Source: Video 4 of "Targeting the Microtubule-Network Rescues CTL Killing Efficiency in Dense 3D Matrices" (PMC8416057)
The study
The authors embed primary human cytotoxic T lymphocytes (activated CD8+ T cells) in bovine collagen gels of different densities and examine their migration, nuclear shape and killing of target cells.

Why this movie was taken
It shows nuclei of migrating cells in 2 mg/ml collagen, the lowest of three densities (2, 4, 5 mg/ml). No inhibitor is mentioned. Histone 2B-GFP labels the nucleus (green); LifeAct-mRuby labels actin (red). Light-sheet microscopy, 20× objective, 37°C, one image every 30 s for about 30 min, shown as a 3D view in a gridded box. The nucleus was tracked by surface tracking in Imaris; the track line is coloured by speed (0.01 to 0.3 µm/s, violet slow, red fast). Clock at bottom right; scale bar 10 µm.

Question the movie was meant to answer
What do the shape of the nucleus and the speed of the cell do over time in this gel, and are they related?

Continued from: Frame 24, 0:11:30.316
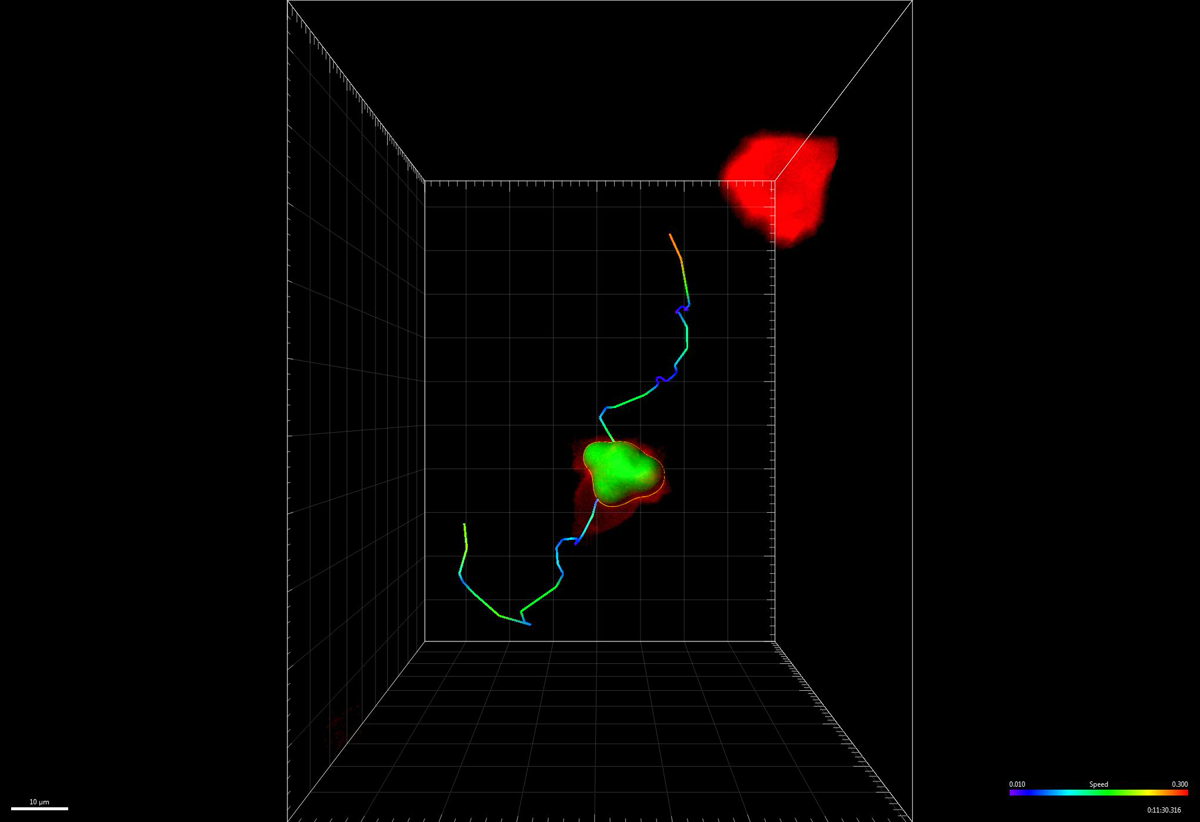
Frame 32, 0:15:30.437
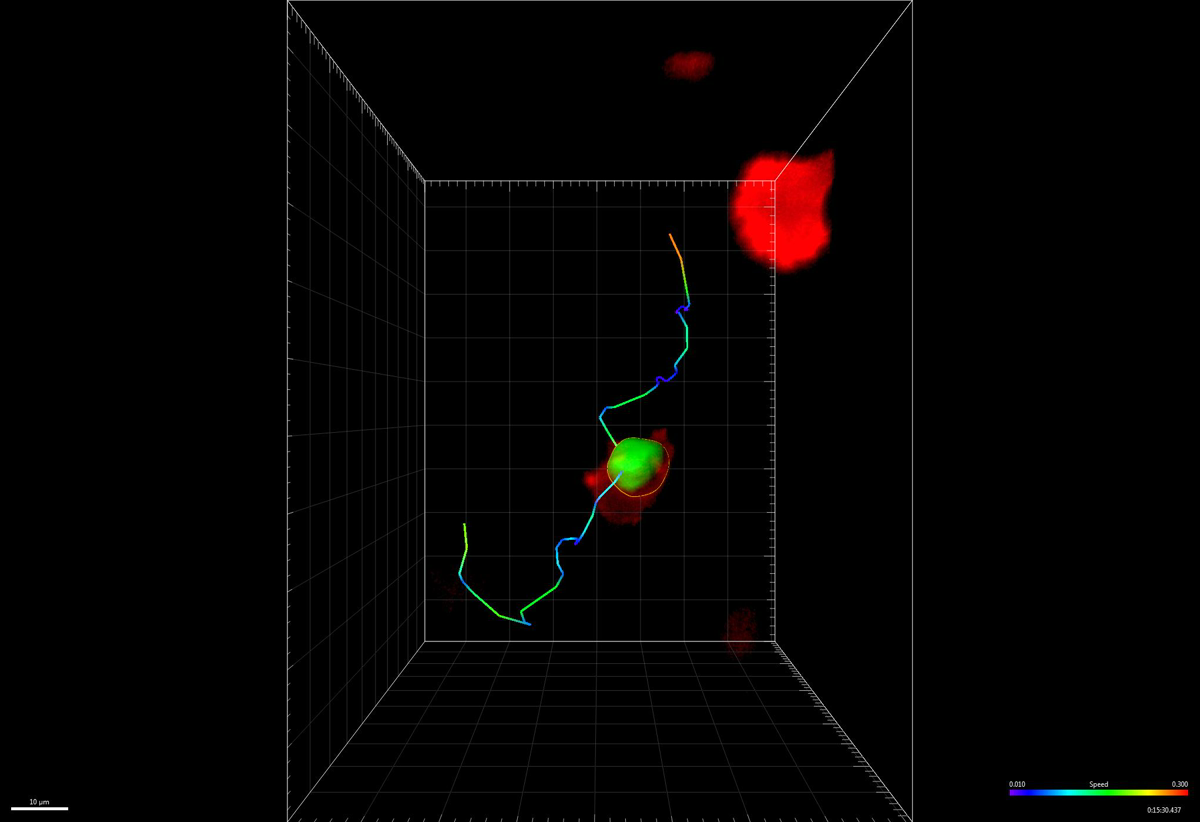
The T cell makes almost no headway for three and a half minutes while its nucleus keeps changing shape, then the nucleus slips sideways and probably in depth. The three lobes first merge into a bean, its larger arm pointing toward the coming path. That arm is withdrawn into a compact body, which becomes an upright oval and by 15:00 sends out a similar lobe. Until then the nucleus wanders in a loop, including a retreat of about 3 µm, at roughly 1 to 2.5 µm per half minute. These look like failed attempts to enter a gap, which supports an obstacle, although cortical pressure could also raise the lobes.

In the last half minute the lobe is withdrawn and the nucleus shifts about 4 µm away from that side, ending small and round. The track marks about 0.15 µm/s here, more than the movement in the plane accounts for, and the nucleus now lies behind its own track line. It has therefore probably backed out and moved in depth, and the roundness may be partly an end-on view.

The cell has not stopped working: F-actin extensions move from one flank to the front, then form bumps on several sides. By the end there is a dense spot on a rear flank and a point ahead. Polarity is therefore unstable too, and the frames cannot say whether blockage or repolarisation came first. Large shape changes brought little speed, whereas the round nucleus is moving fast.

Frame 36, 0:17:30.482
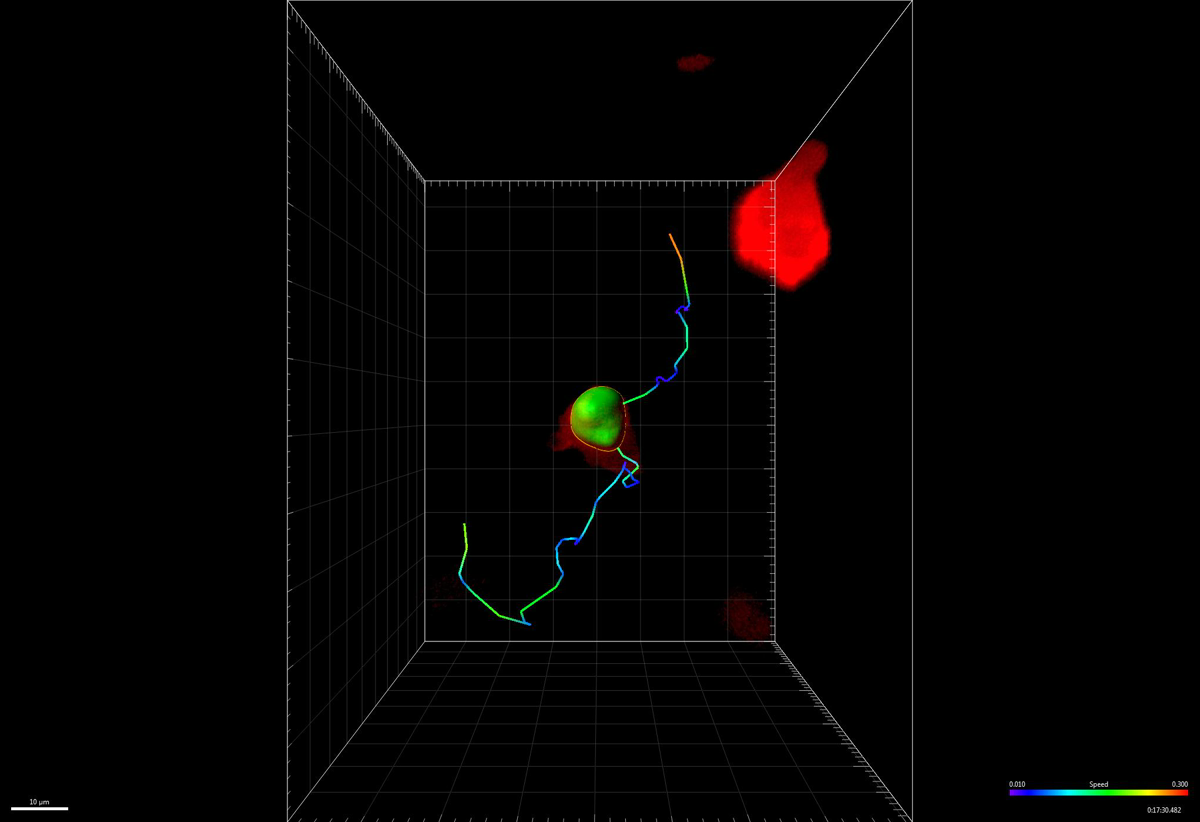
The T cell re-establishes a front and threads its nucleus forward, probably through the gap it had been testing. At 16:00 the round nucleus becomes pear-shaped with its narrow end toward the path, though F-actin still points in several directions. By 16:30 the chromatin tapers to a tip under a small F-actin cap, while most F-actin lies behind. At 17:00 it has two lobes, the leading one enlarged, across a shallow waist clearest on one side, and some F-actin lies over that waist. By 17:30 the nucleus is smooth and compact again, with two F-actin extensions left at the rear.

This taper, waist and rounding is the clearest sign yet of a constriction passed lobe by lobe. It supports an obstacle during the stall, although polarity recovered at the same time, so either could have released the cell.

The nucleus advances about 2, 2, 4, then 3 µm per half minute in the plane, fastest as the waist forms. The speed-coded track, however, stays between about 0.10 and 0.15 µm/s throughout, so movement in depth probably makes up much of the slower-looking steps, and the waist brings no clear jump in speed. Deformation that shifts chromatin forward along a stable front-rear axis accompanies steady progress; the earlier shape changes without such an axis did not.

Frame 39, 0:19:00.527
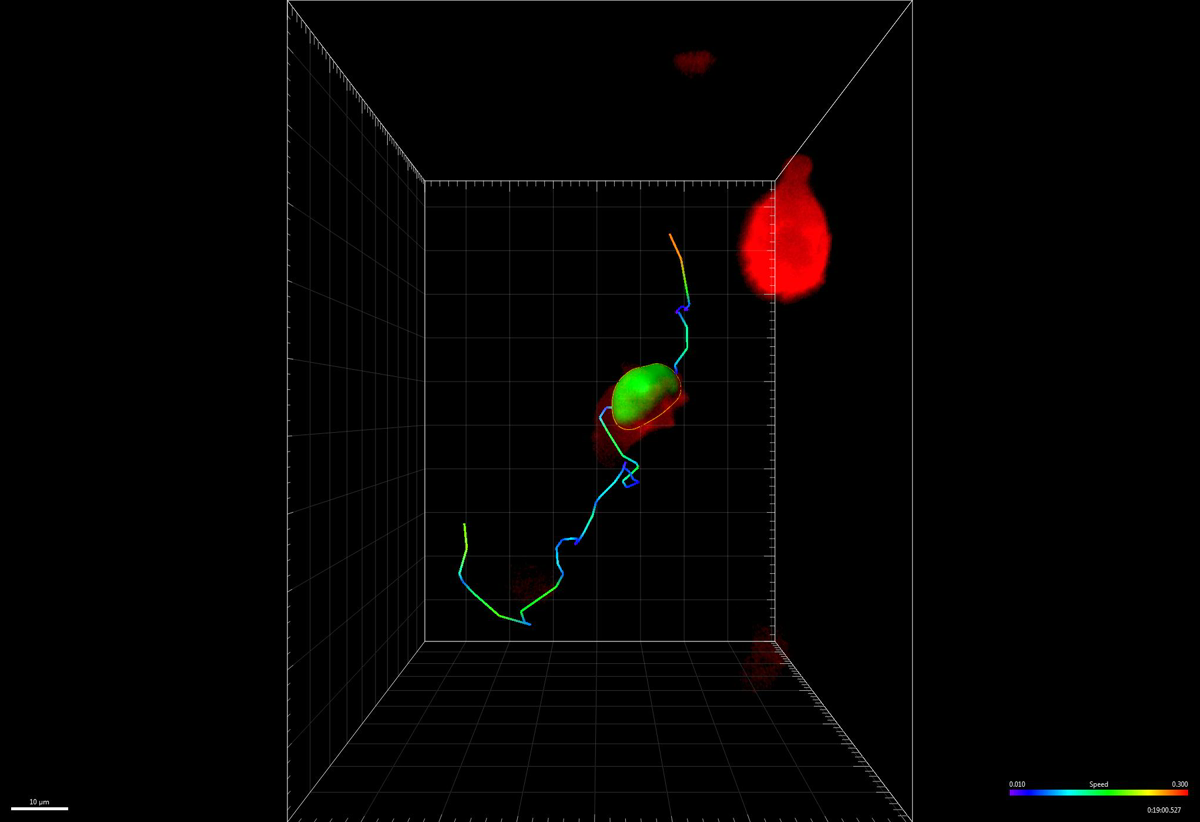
The T cell slows briefly after its squeeze, chooses a new direction and turns, and its nucleus elongates as it moves off. For the first minute the smooth nucleus advances only about 2 µm per half minute, while the rear F-actin extensions give way to short points on several sides. By 18:30 the largest F-actin protrusion lies on the flank toward which the path bends, and the nucleus has raised a blunt shoulder near it. In the last half minute the nucleus swings its long axis round and covers about 6 µm in that direction, as an elongated oval.

The protrusion appears before the bulk of the nucleus follows, which supports actin-led steering here. By 19:00 F-actin trails behind and along one flank. It lies over that side of the nucleus and makes it look dented, but the nuclear outline there is nearly straight, so no fibre need be pressing in.

The fastest step again comes with elongation along the path, but without a waist, so this faster movement need not involve a tight constriction.

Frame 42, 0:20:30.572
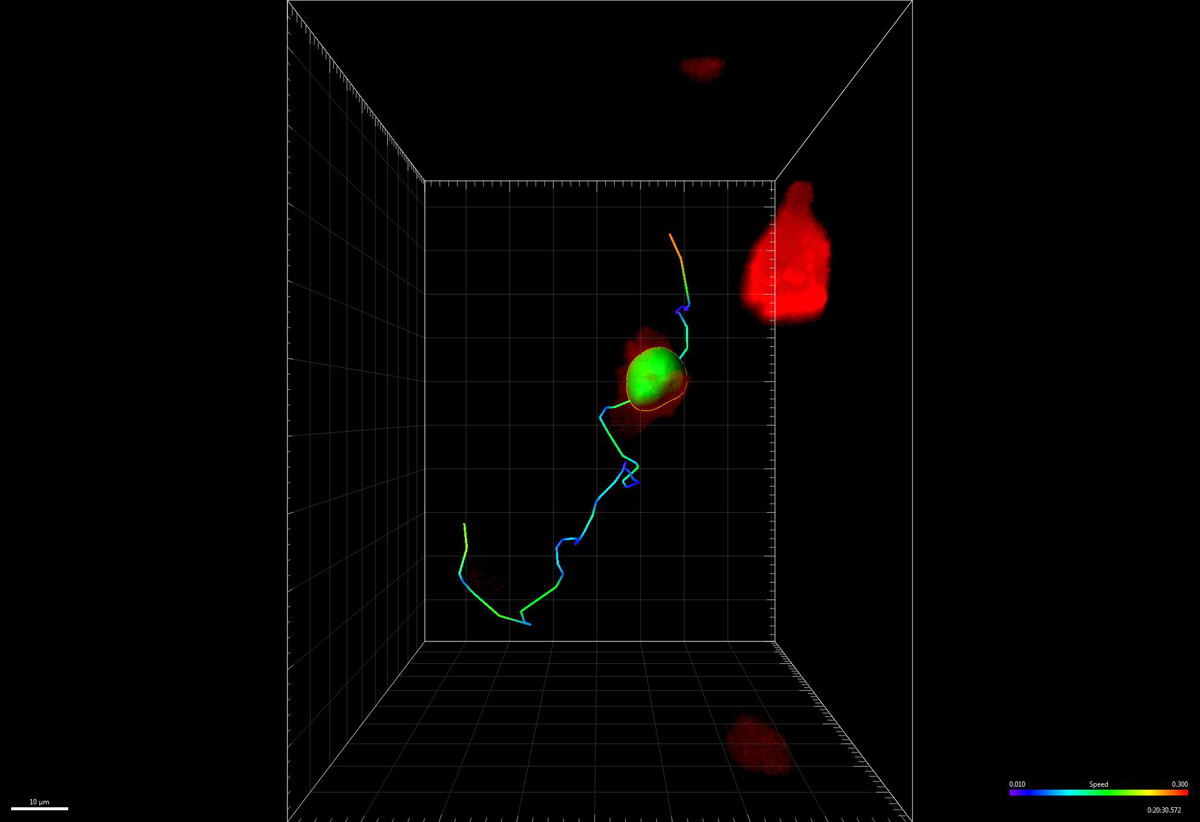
The T cell slows again and extends a new protrusion ahead, while its nucleus relaxes from an elongated to a rounded form. In the first half minute the nucleus advances about 2 to 3 µm and becomes pear-shaped, its narrow end toward the coming path, with F-actin mostly in a tapered rear. It then rounds up and creeps about 1 µm or less per half minute. Meanwhile the rear F-actin shrinks, bumps appear ahead and on one flank, and the forward ones merge into a broad protrusion by 20:30. The cell has probably lost some rear contraction, and the nucleus has not yet followed the protrusion, which may be a new front or only a probe.

This slow phase shows no waist, so repolarisation explains it as well as an obstacle does.

A neighbouring LifeAct-bright cell glides about 4 µm, trailing a knob that resembles a uropod, the rear extension of migrating T cells.

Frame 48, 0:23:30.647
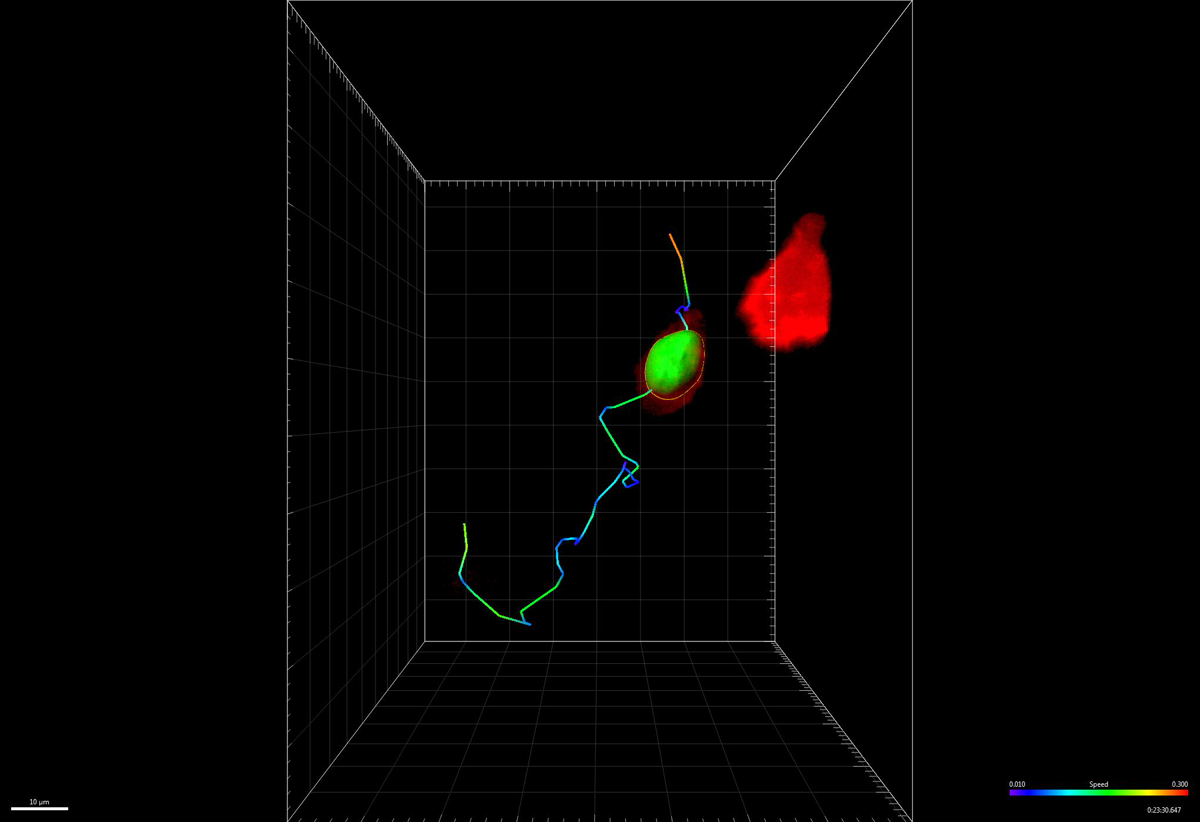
The T cell stays slow for most of these three minutes while it tries out and drops several fronts, then begins to commit. The broad forward F-actin protrusion lasts only until about 21:00. By 21:30 it has shrunk, and a point extends from the flank instead, then gives way to short bumps on several sides. The broad protrusion was therefore another probe.

The nucleus stays a smooth, rounded oval and creeps about 1 µm or less per half minute, so unstable polarity explains this pause better than a tight squeeze.

At 23:00 a small chromatin lobe appears inside a renewed F-actin protrusion on that flank. By 23:30 it has merged into an oval lengthened along the path, with F-actin at its tip and rear, and the advance rises to about 1.5 µm. The lobe probably tested a gap, though cortical pressure or rotation could also produce it. Elongation again accompanies repolarisation, but so far brings little speed.

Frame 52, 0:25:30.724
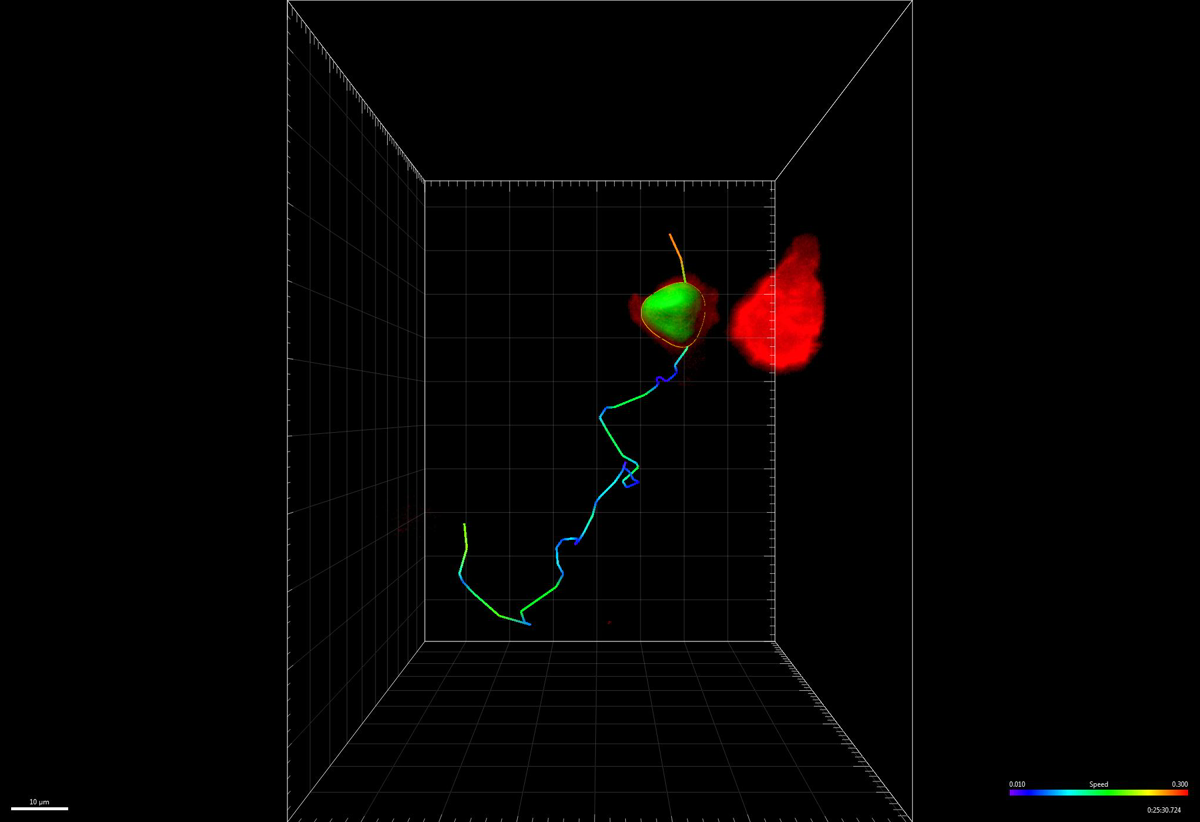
The T cell turns its new polarity into a brief advance, then stalls as F-actin shifts to its flanks. By 24:00 the nucleus is a long, slightly dented bean along the path, and at 24:30 it becomes a pear, broad in front and narrow behind. F-actin trails in a tail with a side point. By 25:00 the nucleus has drawn in its narrow rear and become compact, as if its bulk had moved forward first and rear contraction brought up the rest. No deep waist forms, so any constriction was mild.

The nucleus advances steadily, about 3.5 µm per half minute for a minute and a half, so the elongation in my last note did lead into faster movement. It then moves less than 1 µm as it widens into a rounded triangle across the path, while the tail fades and F-actin extends from both flanks. Loss of a single axis probably explains this stop, though an obstacle ahead is possible.

At 25:00 one flank extension seems to reach the neighbouring cell, but depth leaves contact uncertain.

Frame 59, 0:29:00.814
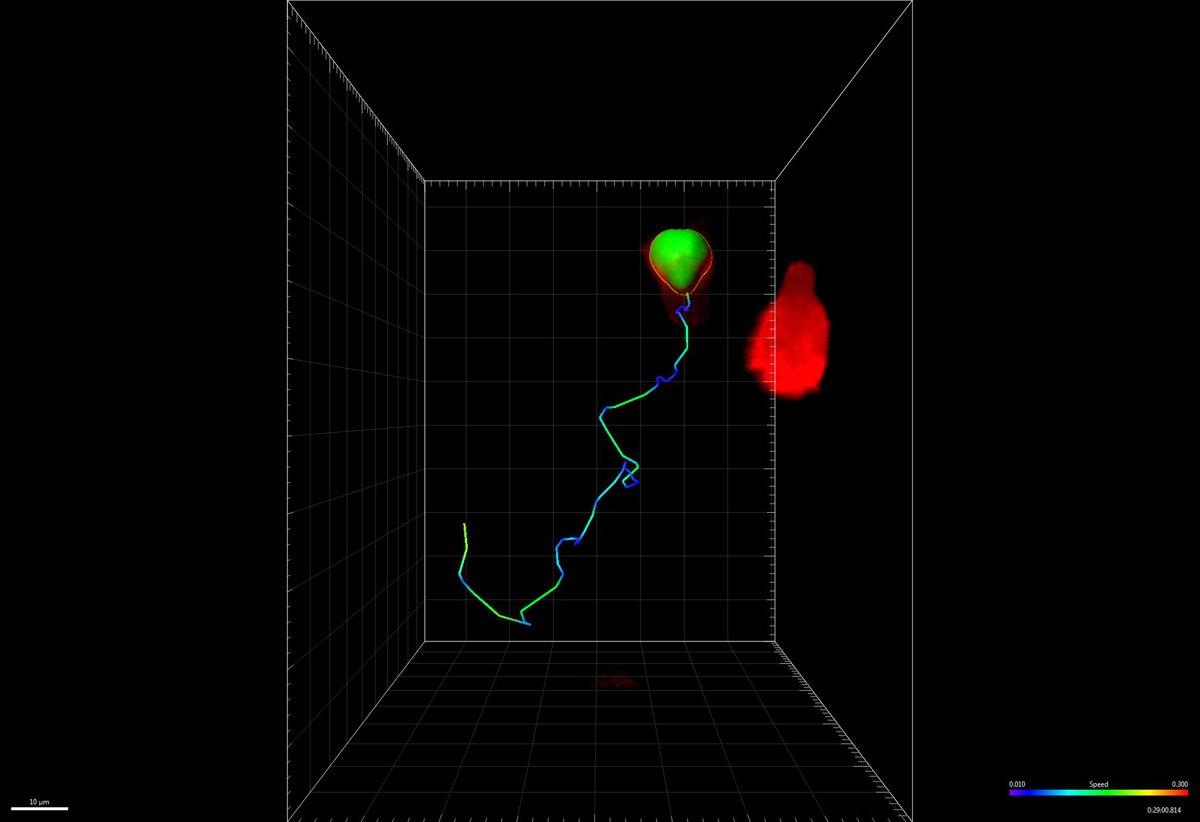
The T cell re-establishes one front after a stall of about two and a half minutes, then moves its nucleus forward, probably through a constriction. During the stall the nucleus drifts less than 3 µm net and relaxes from a triangle to an oval, then a sphere, while F-actin extensions appear on different sides. This fits unstable polarity better than a nucleus repeatedly trying a gap.

By 28:00 F-actin points along the coming path while the nucleus is still round. Half a minute later the chromatin has a smaller leading lobe and a mild waist inside that protrusion, and by 29:00 it is broad in front and tapered behind, with F-actin trailing. Its bulk has probably passed into the front lobe, with rear contraction helping. The nucleus advances about 3, then 5 µm per half minute in the plane. The track marks speed rising to about 0.26 µm/s, nearly 8 µm per half minute, so part of the run is probably in depth. Deformation along a stable axis again accompanies speed, although the highest speed comes after the waist has gone.

The neighbouring cell moves away, so any contact did not become lasting attachment.

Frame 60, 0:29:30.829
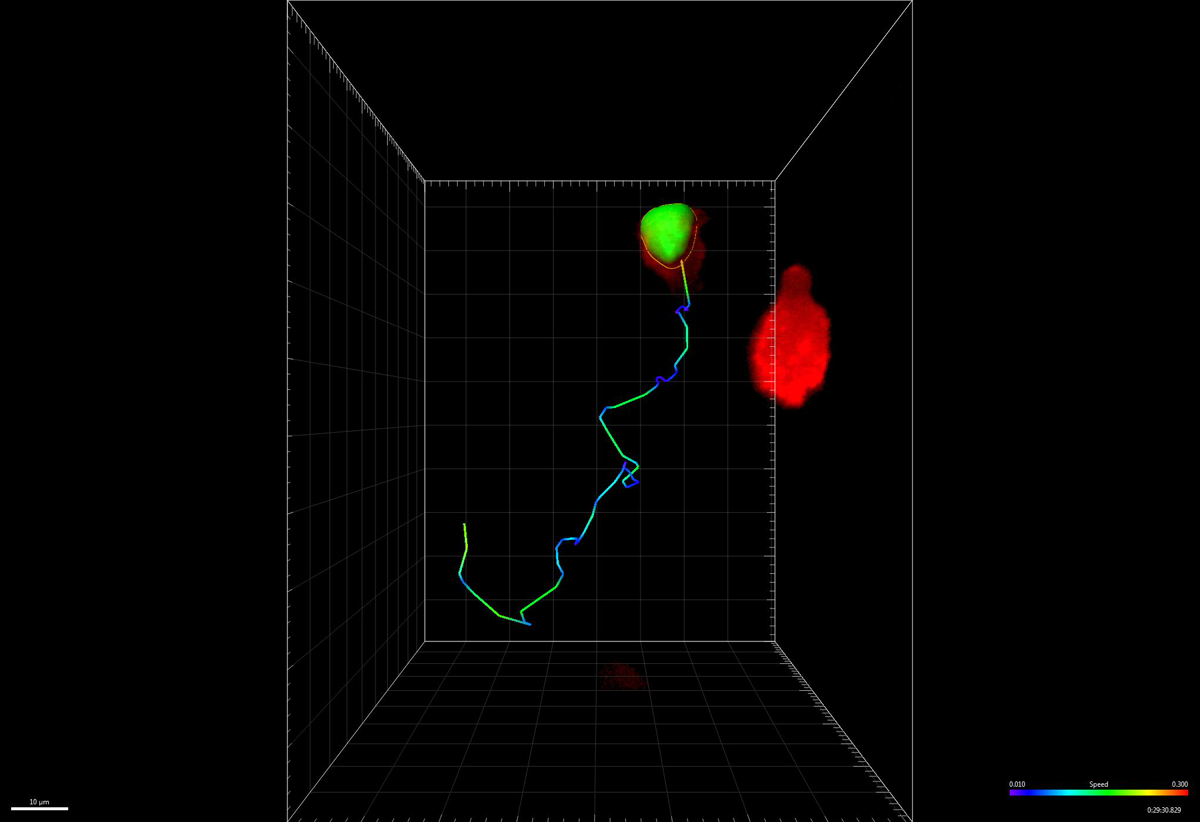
The T cell keeps its new polarity and continues its fast run, carrying the nucleus forward about another 5 µm in the plane while nuclear shape changes little. The chromatin remains broad in front with a narrower rear, its flattened front rounds slightly, and no waist forms. The newly exposed track is marked about 0.27 µm/s, or 8 µm per half minute, so speed is sustained after the waist has gone, and the cell is probably also moving in depth. This fits a nucleus that has cleared a mild constriction and is still recovering its shape.

F-actin trails behind and along one flank, with little ahead, and the nucleus veers away from that flank. Contraction there probably helps to push it, although fibres could deflect it too. Again, a stable front-rear axis goes with speed better than the degree of deformation does.

The neighbouring cell barely advances, but its rear knob stays set off by a neck, in keeping with the uropod reading.

